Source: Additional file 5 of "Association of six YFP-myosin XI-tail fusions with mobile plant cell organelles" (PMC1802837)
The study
The authors take the tail regions of six Arabidopsis class XI myosins, replace the motor and neck domains with yellow fluorescent protein (YFP), express these fusions transiently in plant cells, and ask where in the cell each one goes and how the labelled structures behave over time.

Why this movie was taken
It is one of several time series showing individual tail fusions in living cells. Onion cells were bombarded with DNA encoding YFP::myosin XI-15-tail (myosin XI-15 is also called At XI-I) and filmed 24 h later on a confocal microscope. The fusion has no actin-binding motor domain. Yellow is the YFP signal; no other marker is described for this movie. Single panel. The movie plays at 10 times real speed; the frame interval is not stated, and there is no printed clock or scale bar in the frames supplied.

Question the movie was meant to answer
Where does the YFP-tagged tail appear in the cell, and does the labelled material change position over time, and if so how?

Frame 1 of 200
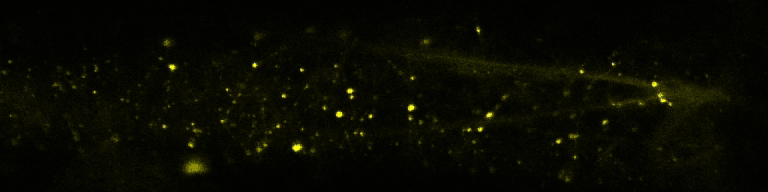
The onion epidermal cell holds its cytoplasm in a thin layer around a huge central vacuole and in strands that cross it. In such cells, class XI myosins normally walk along actin bundles, hauling organelles and driving streaming. The tail is the cargo-binding end. With YFP in place of motor and neck, the fusion can report where myosin XI-15 docks but cannot walk on actin itself. Any directed travel would therefore have to come from the cell's own motors, either on the same organelle or perhaps paired with the tail through its coiled coil, or from bulk flow. Excess tail might instead compete for docking sites and slow transport.

At 24 h, the tail is concentrated in many separate puncta scattered through the cell, from faint specks to a few much brighter bodies, which suggests binding to small organelles or assembly into clusters; without a second marker their identity is open. Some puncta lie along faintly labelled bands that converge toward one end of the cell, probably cytoplasmic strands or thicker cytoplasm carrying a soluble pool of fusion. The large, soft-edged body may be an aggregate, out-of-focus material or possibly the nucleus, since an XI-I tail labels both nucleus and motile puncta in tobacco [PMC4033215]. One frame cannot show movement, so the test is whether puncta jiggle in place, drift together or run individually along tracks.

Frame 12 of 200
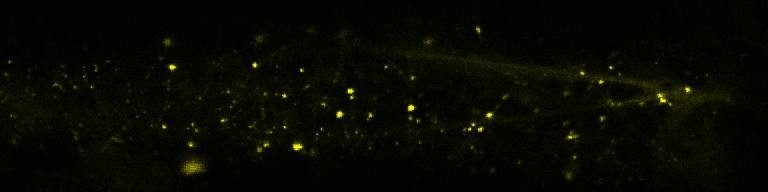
Transport along the strands is already under way: a small tail-labelled punctum starts in mid-cell and runs steadily along the faint lower strand toward the junction through frame 12, while most neighbours hold position. Stage drift or whole-cell flow cannot explain a lone mover among parked bodies. Where the strands converge, one bright punctum leaves its place beside a stationary cluster and advances toward the cell end in uneven steps, nearly pausing by frame 12. A third appears beside another punctum around frame 8, moves down to the upper strand by frame 10, then barely shifts. It may have split off or simply been unresolved before.

Long steady travel beside stop-and-go steps is probably endogenous full-length myosins pulling organelles along actin, with the motorless tail riding as a passenger; local streaming within a strand remains possible. The parked majority may be tethered or between runs, or slowed by excess tail competing for docking sites, but this movie has no uninhibited cell for comparison.

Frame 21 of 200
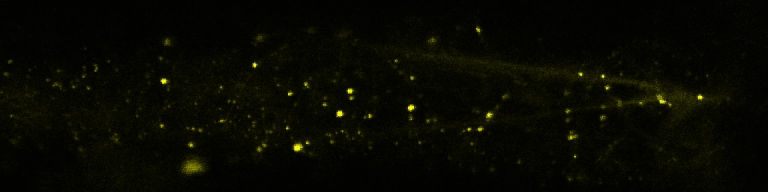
The tail-labelled bodies keep switching between parked and moving states, each on its own schedule. The lower-strand runner keeps going through frame 21, passing close to a group of parked puncta around frames 12 to 14 without dislodging them, and a fainter one that had barely moved ahead of it sets off along the same strand around frame 13. Toward the far end of the cell from the junction, a bright punctum holds still through frame 15, runs sideways across the cell until about frame 19, then nearly stops, while bright neighbours barely move.

The punctum advancing toward the cell end resumes after its near-pause, stops by about frame 15 and stays there, while the cluster behind it remains parked.

A parked body that starts suddenly fits engagement of an endogenous myosin with actin, or release from a tether, better than diffusion. The crosswise run argues against one cell-wide stream, though local flow could still carry individual bodies. Label persists on bodies both moving and parked, so carrying the tail does not by itself set the state. Whether excess tail lengthens the pauses cannot be judged here.

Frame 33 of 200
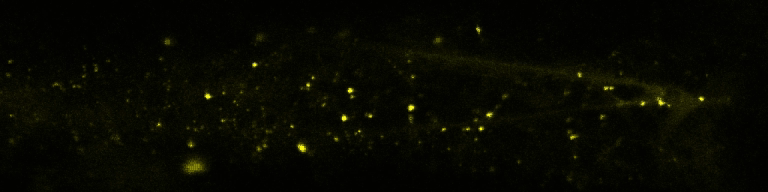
Individual tail-labelled bodies keep making runs, and one now shows that it can change course. The bright punctum that earlier ran sideways speeds up again, covering most of its path between frames 23 and 27 as it heads mainly along the cell's long axis toward the strand junction. It then slows to a creep, while the large soft-edged body and most puncta hold position. A new heading probably means a switch onto another actin bundle, though changing local flow could also turn it.

The lower-strand runner continues without turning back through this whole interval and nearly stops just short of the junction by about frame 32, having crossed from mid-cell since frame 1. Other small puncta follow along the same strand, so one track serves several bodies, as expected of a lasting actin bundle. In mid-cell a punctum parked through frame 27 jumps beside its neighbour by frame 29. Near the junction another leaves the upper strand and stops beside a stationary body, still resolved as two. The punctum at the cell end was not fully parked: it slips back slightly and returns by frame 33, perhaps on a slack tether.

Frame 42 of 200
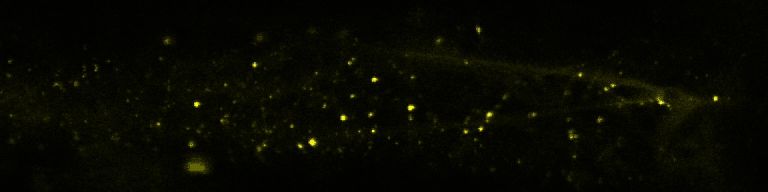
Paired tail-labelled bodies are coming apart, so sitting together does not commit them to moving together. In mid-cell, a bright punctum with a dimmer partner stays put through frame 37, then leaves at frame 38 and moves on, while the partner remains. Nearby, a large bright body elongates and resolves into two by frame 37; the larger one creeps away. This could be fission, but two overlapping organelles separating is equally possible. Probably an endogenous myosin pulls one member while the other stays tethered.

Two small puncta run in file along the same curved path, and the leader nearly stops by frame 42 as the follower closes in. That suggests a shared actin bundle, though a local stream could also carry both. On the lower strand, the advancing punctum reaches the junction cluster and is no longer resolved from it, while others already on the same strand follow at intervals. The bright far-end punctum turns back and crosswise between frames 34 and 37, then parks, so not every step is toward the junction. The cell-end punctum advances again in two steps separated by a pause, so it was between runs rather than permanently docked.

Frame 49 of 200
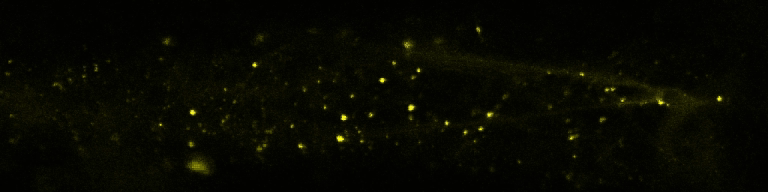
Traffic in this interval runs mostly toward the strand junction, yet each tail-labelled body keeps its own speed. A small mid-cell punctum makes a quick run through frame 47, passes close to a parked bright body without dislodging it, then nearly stops. The larger member of the separated pair creeps the same way and speeds up by frame 49. Two puncta set out one after the other, the second following a similar path at a distance, and single puncta advance along both the upper and lower strands.

A shared heading probably reflects actin bundles of like polarity, since plant class XI myosins studied elsewhere walk toward barbed ends. It makes local streaming more plausible than before, but parked bodies beside the runners, and a bright punctum far from the junction that moves crosswise only from frame 48, still argue against bulk flow alone.

The body that appears by frame 47 at the upper strand's far end probably rose into focus. The cell-end punctum is almost still.

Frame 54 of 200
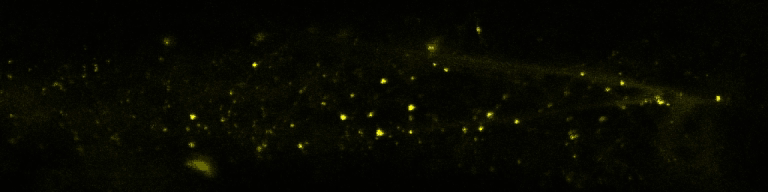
Transport toward the strand junction continues, and now includes one of the largest tail-labelled bodies. The big mid-cell body creeps through frame 51, then accelerates, with its longest step into frame 54. A small punctum starts ahead of it, running past a parked bright body. Large size therefore does not prevent movement; the acceleration probably reflects more endogenous myosins engaging actin or a tether giving way.

Near the far end of the upper strand, three bodies advance together, as local flow could produce. Yet by frame 54 the largest has almost stopped while the rearmost speeds up, and a dim punctum beside them stays parked. Separate runs on neighbouring actin tracks, perhaps within some flow, fit better than one stream carrying all three.

Along the lower strand, another small punctum threads past several stationary bodies without shifting them, slowing gradually. Parked bodies thus do not block the route. A dim, blurred body also reaches the large soft-edged body from the far end and is no longer resolved from it by about frame 54, giving it a tapered end; contact is likely, fusion is not shown. The cell-end punctum hardly moves.

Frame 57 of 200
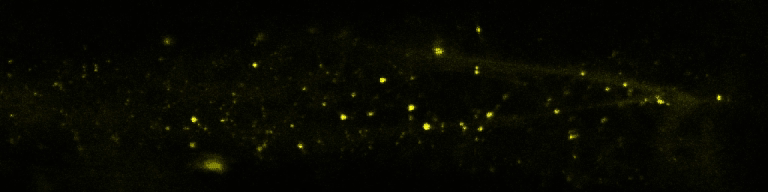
Several tail-labelled bodies are now in sustained runs toward the strand junction, each at its own speed. The clearest case is the pair near the far end of the upper strand: the smaller, trailing punctum overtakes its brighter partner by frame 56, then slows while the partner speeds up and draws level by frame 57. Brightness is the only guide to which is which, but a swap like this is hard to get from one stream carrying both. Separate endogenous myosins on neighbouring actin filaments fit better, perhaps with some local flow.

The large mid-cell body keeps up its pace, passing a parked bright body, while the small punctum ahead follows nearly the same line and reaches another parked body. They probably share an actin bundle. A further punctum runs steadily along the lower strand.

The large soft-edged body, stationary earlier, now shifts the same way, so it is not permanently fixed; being pulled or pushed by surrounding cytoplasm are both possible. Most other puncta stay parked.

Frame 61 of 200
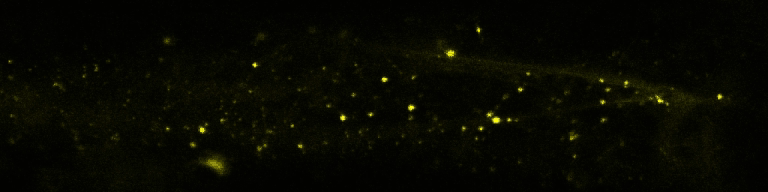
Two tail-labelled bodies that had been travelling together now part company. The pair by the upper strand keeps close company toward the junction through frame 59. Then one continues along the strand while the other veers away, toward the lower strand. One shared stream would hardly separate such near neighbours; endogenous myosins taking them onto different actin bundles is a likelier cause, though flow can also fork where strands branch.

The big mid-cell body moves fastest between frames 58 and 60. It brushes past a parked bright body without dislodging it, then slows by frame 61. Ahead of it, a small punctum leaves a parked partner and runs along nearly the same line onto the lower strand, strengthening the case for a shared track.

Farther along that strand, another punctum speeds up after frame 58. On the upper strand, one parked through frame 59 sets off abruptly. The soft-edged body barely advances, so its earlier shift has not become a sustained run.

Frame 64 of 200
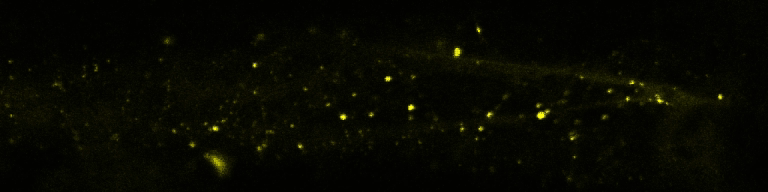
Separate transport routes now feed the same stretch of lower strand. The big tail-labelled body regains speed with each step and closes on the small punctum ahead, while the punctum that veered off the upper strand comes in sideways, slowing. By frame 64 all three sit together, still resolved, so crowding is shown but fusion is not. The veering punctum's former companion keeps a fast, nearly even pace along the upper strand, which supports the earlier reading that they took different tracks, probably actin bundles that converge here.

Farther along the lower strand, a punctum nearly halts after frame 63 as the big body behind it accelerates. Such opposite changes suggest individual engagement of endogenous myosins, though uneven flow could contribute. Near the soft-edged body, a bright punctum that barely moves through frame 62 then sets off toward the junction. The soft-edged body mainly changes shape, perhaps deformed by nearby cytoplasm or changing focus. Most other puncta stay parked.

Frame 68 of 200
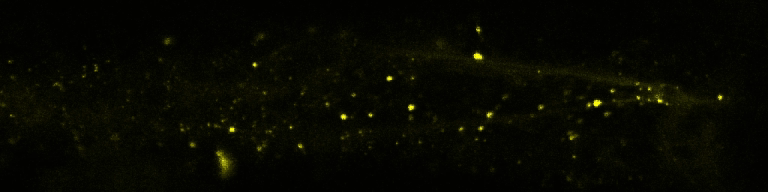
The big tail-labelled body overtakes the small punctum ahead of it, so their meeting was a passing encounter and not a merger. The two are unresolved at frame 65, then separate with the big body leading; the small one follows it along the lower strand and narrows the gap by frame 68. The third member, probably the punctum that veered off the upper strand, stops at the meeting place. Three near neighbours with three speeds fit individual endogenous myosins on shared or adjacent actin better than one uniform stream, though flow within the strand could help the two runners.

On the upper strand, a large bright body almost still through frame 66 accelerates toward the junction, while a small punctum runs ahead of it. The former companion of the veering punctum runs on into the crowded junction, where it can no longer be followed.

Near the cell's far end, a bright punctum moves, then slows, as the soft-edged body beside it shifts slightly the same way and changes shape. Local cytoplasmic drag could explain both. Most other puncta stay parked.

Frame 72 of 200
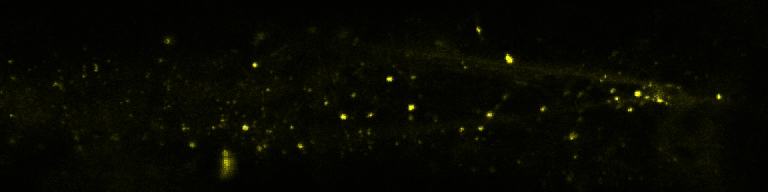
Two large tail-labelled bodies now run toward the strand junction on separate routes with different speed patterns. The big body on the lower strand lengthens its steps and by frame 72 reaches the edge of the junction cluster, still resolved. On the way it passes a parked punctum without dislodging it and overtakes a slower small one travelling the same way. On the upper strand, the large body steps forward, slows through frame 71, then speeds up again. Its outline also changes as it goes, so it may be turning or may be a cluster of several organelles.

Different speeds side by side still fit endogenous myosins engaging and releasing actin better than one uniform stream, though flow along the strands could add to the travel. Near the far end of the cell, the bright punctum makes one clear step, then only creeps, and the soft-edged body beside it changes shape but stays in place after frame 69. Their near-simultaneous slowing is compatible with shared local drag. Most other puncta remain parked.

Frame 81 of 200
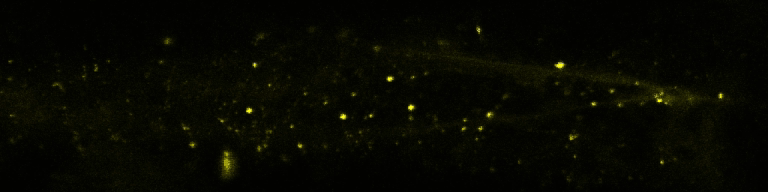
The junction looks like a passage and not a terminus for the largest body. The big tail-labelled body enters the cluster by frame 75 and is no longer resolved. At frame 81 the cluster dims abruptly while a blurred patch spreads beyond it toward the cell end, so the body is probably moving on and out of focus; dispersal would look less directional.

Traffic near the junction also uses more than one route. The small punctum that the big body overtook beside the lower strand, long parked before that, stops short of the cluster and turns aside, drifting crosswise through frame 75, speeding up to frame 79, then heading almost straight across the cell. It probably boarded a differently oriented actin bundle, though a branching stream is possible.

On the upper strand, the large body advances unevenly, slowing clearly after frame 78. A dim punctum just beside the strand lags as the large body moves fastest, then gains on it as it slows, as expected if endogenous myosins drive each separately. A lower-strand punctum sprints between frames 75 and 77, then slows.

Near the far end, the bright punctum edges crosswise with a pause through frame 78, while the soft-edged body stays put, weakening the idea of shared drag. Most others remain parked.

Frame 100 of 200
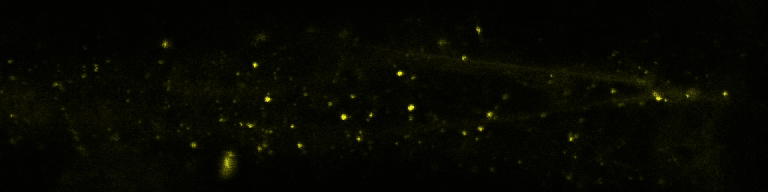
Tail-labelled bodies on the upper strand keep running toward the junction, each at its own pace. The large body restarts from its near-stop: it creeps to frame 84, speeds up by frame 87 and runs on to the junction. A smaller punctum far behind travels faster and narrows the gap, and a third follows more slowly. This fits endogenous myosins re-engaging the same or adjacent actin bundles, perhaps helped by flow along the strand. A dim punctum just beside the strand instead slips a short way back from about frame 85 and parks, so direction is not uniform.

The large body passes the junction at frames 96 to 97, blurs and enlarges, and continues toward the cell end as a soft patch through frame 100. It is therefore probably leaving the focal plane as it travels, and the junction is a waypoint. The punctum that turned aside near the junction fades out by frame 85, so its destination is unknown.

In mid-cell, a long-parked bright body makes one short hop between frames 84 and 87, then parks again, as if briefly pulled or untethered. The far-end punctum creeps, turning gradually toward the long axis. The soft-edged body and most puncta stay put.

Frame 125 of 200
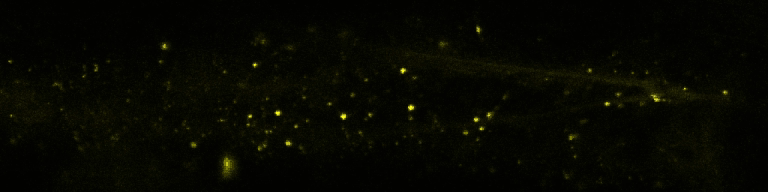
Tail-labelled bodies now use the lower-side route in succession, each starting at its own time. A mid-cell punctum creeps until about frame 104, then makes a fast, sustained run along the lower strand, slowing as it nears the junction by frame 125. Around frame 113 it passes a group of three parked puncta, which stay in place. Farther back, a punctum that sat still through frame 109 sets off along nearly the same line, lengthens its steps and reaches that group by frame 125.

A further body comes off the soft-edged one. A compact bright spot sits at its upper end through frame 117, separates at frame 118, when that end loses about half its signal, and runs to near the position the earlier punctum left. It was probably a separate organelle resting against the soft-edged body, though budding cannot be excluded; an endogenous myosin is the likely puller.

Repeated use of one path with staggered starts suggests a lasting actin bundle, perhaps with some flow. On the upper strand, a punctum moves fast, nearly stalls around frame 108, speeds up again, then slows, out of step with the lower traffic. The earlier far-end punctum, now nearer mid-cell, swings back to a crosswise creep. Most puncta stay parked.

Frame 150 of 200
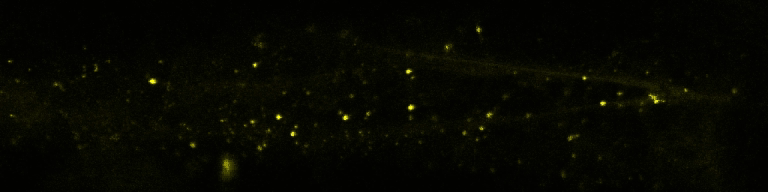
Tail-labelled bodies travel, park and turn independently. The punctum that had reached the group of three leaves it along the lower strand, nearly pauses around frame 133, then runs again and stops by frame 142. It parks roughly where an earlier punctum was at frame 125; that one meanwhile creeps into the junction cluster and is no longer resolved. Reuse of the route again suggests a lasting actin bundle, with stops set body by body.

A small punctum joins the upper strand, slows before frame 137, then runs quickly past a bright parked body and nears the junction by frame 150. Endogenous myosins probably drive these runs, perhaps with flow.

At the far end, a soft-looking body parked through frame 137 first moves away from the junction, then crosswise, then obliquely back. Such turns fit switching between actin filaments, though an eddying local flow is possible. Its brightening probably reflects movement into focus, not tail recruitment. The large soft-edged body and most others stay parked.

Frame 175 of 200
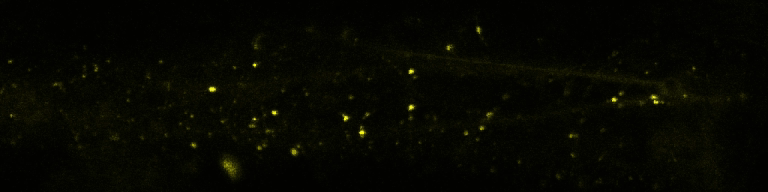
Tail-labelled bodies still start and stop on independent schedules. The far-end body that had looked soft and then sharpened as it turned now moves toward the junction with some crosswise drift, stalls and slips back slightly around frames 166 to 170, then speeds up to frame 175. A mid-cell punctum, the one that came off the soft-edged body and then parked, stays put through frame 158 and begins a sustained, slightly uneven run the same way. It passes close to a parked bright body around frame 171 without dislodging it. Their mismatched pauses fit separate endogenous myosins engaging actin better than one shared stream, though flow could add to either run.

The lower-strand punctum that stopped by frame 142 hardly moves until frame 173, then advances toward the junction cluster. Its stop was therefore a pause, and long parking does not mean permanent docking. By contrast, the bright body that had earlier crept in from the far end makes a slight hop away from the junction.

Another body becomes prominent in mid-cell by frame 175. It creeps as a blur beside the soft-edged body before sharpening as it moves off, so it probably came into focus. The soft-edged body changes shape while staying in place, and most puncta remain parked.

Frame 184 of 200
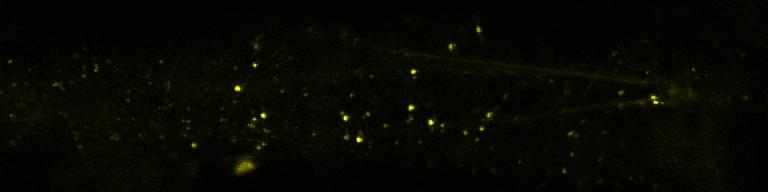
Two tail-labelled bodies now follow one another along the lower-side route. The mid-cell runner keeps a fairly even pace toward the strand junction, passing just beside another parked bright body around frame 181 without dislodging it. The body that became prominent behind it makes its own run, quickest between frames 178 and 181, and slows by frame 184 near where the runner was at frame 175. Independent speeds on one path again suggest endogenous myosins using a lasting actin bundle, perhaps helped by flow.

The lower-strand punctum slows and merges optically with the junction cluster by frame 181. At frame 182 a body appears on the cluster's other side and blurs by frame 184, so the punctum probably passed through and is leaving focus, though another body could have been displaced from the cluster.

The mid-cell bright body goes on backing away from the junction, then parks by frame 179. The far-end punctum only creeps until frame 181, then steps forward sharply. The soft-edged body swings its long axis and, after frame 179, shifts the same way. Loosely matched timing allows shared local drag, but small puncta between them stay put, so any flow is local. Most others remain parked.

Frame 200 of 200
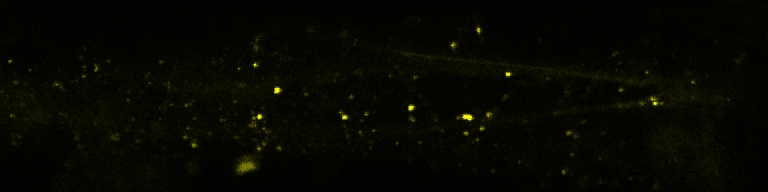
The tail-labelled bodies end the movie still switching between runs and pauses, each on its own schedule. The mid-cell runner sprints to frame 187 and parks near a small stationary punctum. Its follower accelerates along nearly the same line, passes the same parked bright body around frame 192 without dislodging it, and catches the runner by frame 197. The two make one elongated shape, so contact is possible, but fusion isn't shown.

Nearer the upper strand, a bright body almost still through frame 189 leaves a dim partner behind and speeds up sharply after frame 195, converging on that strand. The cell-end punctum, now dim and soft and for long only creeping, leaves its place after frame 186 and moves crosswise along the cell end, so even that stop was not permanent. The far-end punctum does the reverse, running until frame 189 and then nearly stopping. The soft-edged body has almost stopped by then, further weakening the shared-drag idea.

Endogenous myosins engaging actin body by body probably explain this best, with some local flow possible. The motorless tail marks moving and parked bodies alike; whether it slows them needs an uninhibited cell.

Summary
In plant cells, class XI myosins haul organelles along actin and help drive streaming. Here the myosin XI-15 tail, lacking a motor, labels discrete bodies in an onion epidermal cell, and some still travel, so endogenous myosins probably power them, perhaps helped by flow. With no stated frame interval, times are frame numbers. Most bodies are parked at any moment, and some stay so throughout. Others start, stop and turn independently: one far-end punctum runs crosswise in frames 15–19, then along the cell in 23–27. Long runs head almost entirely toward the strand junction from the first frames: one punctum crosses from mid-cell along the lower strand in 1–33, and others follow to the end. Moves the other way are short (34–37, 137–144, 171–179). The big body accelerates from frame 51, overtakes a small punctum around 65–68 and reaches the junction by 75. It probably continues toward the cell end as a blur from 81, as a second large body does from 97, so the junction is a waypoint. Runners repeatedly pass parked bodies without dislodging them. Overall signal fades steadily, probably by bleaching, yet the strands persist to frame 200, as expected of lasting tracks, although actin is not labelled.

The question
The tail appears mainly in scattered puncta of differing brightness, with faint label along cytoplasmic strands (frame 1). The labelled material does change position: individual bodies make stop-and-go or sustained runs along or across the cell, often along strands, while neighbours stay parked (frames 1–33, 51–68, 104–142, 184–197). Overtaking and diverging paths (56–61, 65–68) argue against one uniform stream. The movie clearly shows punctate localisation and movement, so it answers the descriptive question; a later paper by the group also describes vesicle motility as retained with these tails [PMC3807578]. It only partly answers how: without cargo or actin markers, an actin inhibitor or an uninhibited cell, it cannot identify the bodies, prove the motor or show whether the tail slows transport.

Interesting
1. Parked and moving bodies coexist on the same route; some stay parked from frame 1 to 200, others restart after long stops. They may be tethered, or excess tail may block motor docking, as tail-domain competition for cargo sites slows P-bodies in Arabidopsis [PMC8153422]. In the companion onion movie of a peroxisome marker far fewer bodies stay in place from frame to frame, but organelle, cell and possibly frame interval differ. The coexistence is clear, the cause unknown. Test: track the same organelles across tail expression levels and in marker-only cells.

2. The strands are close to one-way. Sustained runs along the cell's long axis go toward the junction, with different speeds and pauses. The bias could reflect actin of mostly one polarity or a net cytoplasmic stream; return traffic may lie out of focus. I am confident in the bias within this focal plane. Test: co-image actin and inert tracer particles, then add latrunculin B. Stopping both would not separate the two, so track bodies against the tracer.

3. The soft-edged body changes shape and shifts toward the junction in two episodes (about 49–70 and 178–186). A blurred body joins it by about frame 54, and a compact bright spot leaves it at frame 118. It may be an aggregate or organelle cluster, or the nucleus: XI-I tail labels the nucleus in tobacco [PMC4033215], and XI-I controls nuclear shape and movement in Arabidopsis [PMC8153422]. The displacement and the departure are fairly certain, the identity is not. Test: nuclear and organelle markers, z-stacks and photobleaching.

